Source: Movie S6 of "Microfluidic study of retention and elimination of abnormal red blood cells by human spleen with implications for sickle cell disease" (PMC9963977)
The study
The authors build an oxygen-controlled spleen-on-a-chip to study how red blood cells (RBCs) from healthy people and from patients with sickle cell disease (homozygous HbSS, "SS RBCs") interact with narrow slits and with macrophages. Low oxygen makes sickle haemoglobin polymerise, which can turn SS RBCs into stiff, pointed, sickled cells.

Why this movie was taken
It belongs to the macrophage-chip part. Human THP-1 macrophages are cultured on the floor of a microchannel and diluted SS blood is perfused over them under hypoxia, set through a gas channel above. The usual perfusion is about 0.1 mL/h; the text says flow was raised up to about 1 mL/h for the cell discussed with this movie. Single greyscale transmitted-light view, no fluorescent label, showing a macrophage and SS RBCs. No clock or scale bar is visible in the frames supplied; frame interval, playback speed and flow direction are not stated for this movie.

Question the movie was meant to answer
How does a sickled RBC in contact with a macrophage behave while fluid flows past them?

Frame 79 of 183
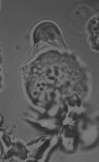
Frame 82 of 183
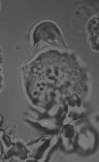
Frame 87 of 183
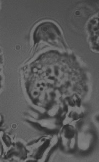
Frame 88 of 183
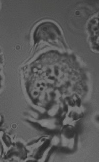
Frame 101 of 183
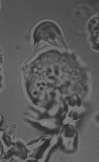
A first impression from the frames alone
A passing cell stalls beside a captured cell, turns, then jumps across it and leaves. Seen: the newcomer slows on arrival, stays with changing inner outline through frame 87, crosses about half a cell width in one frame and has gone by frame 90. Inference: a stall followed by one abrupt release resembles rupture of a weak bond or escape from a mechanical snag more than smooth slow drift. Captured cells could thus briefly detain later ones, a first step to growing a cluster. A brief drop and recovery of flow would give the same trace, because no other moving cell is visible as a clock.

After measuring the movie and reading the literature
Passing sickle-blood cell pauses twice, then slips away
In one recorded event, a red blood cell carried by the flow stopped for a few frames against a cell already stuck to a macrophage cluster, moved past it in one frame, paused again on the far side and was gone, but whether the contact or a brief lull in flow stopped it could not be tested.

The main test this claim needs failed for want of data: no moving object reports on the flow while the visitor is at rest. A search of the cell-free left side found no passer in frames 79-88, though it recovers half-strength copies of a known streak in 11 of 11 frames. So a brief lull in flow is not excluded, and everything below rests on one event.

In sickle-cell disease, red cells pile up on splenic macrophages, and a captured cell might help catch the next. Movie S6 was taken to show one spiky cell gripping a macrophage, but it also records a visitor at the cluster's lower edge.

The visitor is real. It enters blurred in frame 77, slows, slides beside a captured cell while its inner pattern changes, and lies still to within 0.1 px per step over frames 83-86. It changes pattern in frame 87, then its core moves 22 px in one frame, about 0.7 of its width. The first reader missed a second halt on the far side in frames 88-89, and a faint streak in frame 90 that is probably the exit. The captured cell looks unchanged afterwards. Drift, focus and repeated frames do not explain this.

Contact-limited arrest is my preferred reading, at about 60%: both halts are at contacts, and a flow lull would have to come twice, each time at a contact. Snag and bond are hardly separable. A dark patch remaining in frame 88 could be a part still held, or blur. Several results speak against or weaken the reading. One cell in Movie S5 slows nearly to rest on open floor with no obstacle in view. The images before and after the jump do not match, so identity is inferred from position. S5 gives no clean repeat (0 of 1 movie), because every third frame cannot resolve a halt. The only other passer in S6, a streak in frame 52, did not stop, at an unknown height.

The source paper already says upstream cells congest where earlier ones adhered, by barrier or agglutination; the supplementary figures viewed show other experiments. PMC10752522 says adhered aggregates capture or slow passing cells, and the two-step occlusion model is similar. What is left is one instance of a double halt followed by escape. Without a frame interval, no dwell time, force or rate can be given. Dwell at captured cells, bare macrophages and inert posts, with tracer beads, would decide.

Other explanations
1. Weak adhesive bond that ruptures (about 0.25, inside the 0.60). For: at most 0.1 px/frame over frames 83-86, abrupt release, a possible trailing part in frame 88. Against: no tether resolved; no lasting displacement of the captured cell.
2. Brief fall and recovery of flow (about 0.20, raised because no clock was found in frames 79-88). For: would give the same trace. Against: it must fall at first contact, recover for one frame, fall at the second contact and recover by frame 90.
3. Ordinary slow near-floor rolling (about 0.13). For: 1 isolated S5 cell slows to near rest with no obstacle in view, about frames 178-220. Against: here both halts are at contacts, and the jump is abrupt.
4. Identity swap, dropped frame or rolling shutter (about 0.07). For: frame interval unknown, and the frame 87-88 images do not correlate (-0.29 and -0.30), so identity is inferred from position. Against: passers are rare (2 in 183 frames); frame 88's upper region is not a copy of frame 87.

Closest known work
PMC10752522 (nearest; passages opened): sickle RBCs and macrophages in a microchannel and simulations. Says adhered aggregates "could either directly capture the RBCs in the flow or slow down their motion such that the macrophages could retain them". Same: hold-up by adhered cells. Left as new: one visitor's two halts and escape, n = 1. Its videos were not opened.
PMC9963977 (source, passages and Fig. 3 opened): congestion at earlier adhered cells by barrier or agglutination. Differs: accumulation, not escape.
PMC7982466 (review, passages opened): two-step vaso-occlusion (Kaul), adherent cells slow passage, then dense cells jam. Differs: venules, no macrophages.

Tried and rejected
- Flow clock during the halt: no passer found in frames 79-88; frame 89-90 signal is the departing cell's own or too close to it. In the top region the search is weak (5 of 11 full-strength, 0 of 11 half-strength copies found), so its silence there means little.
- Attached-cell wobble as a flow gauge: no change at frames 77-90, but no positive control; not counted.
- Automatic stalled-blob search in S5: mostly flagged resident cells and view shifts; no dwell statistics claimed.
- Rolling-shutter copy in frame 88: not supported.
- Micron scale from the Fig. 3D bar: cell sizes looked too small; pixels used.

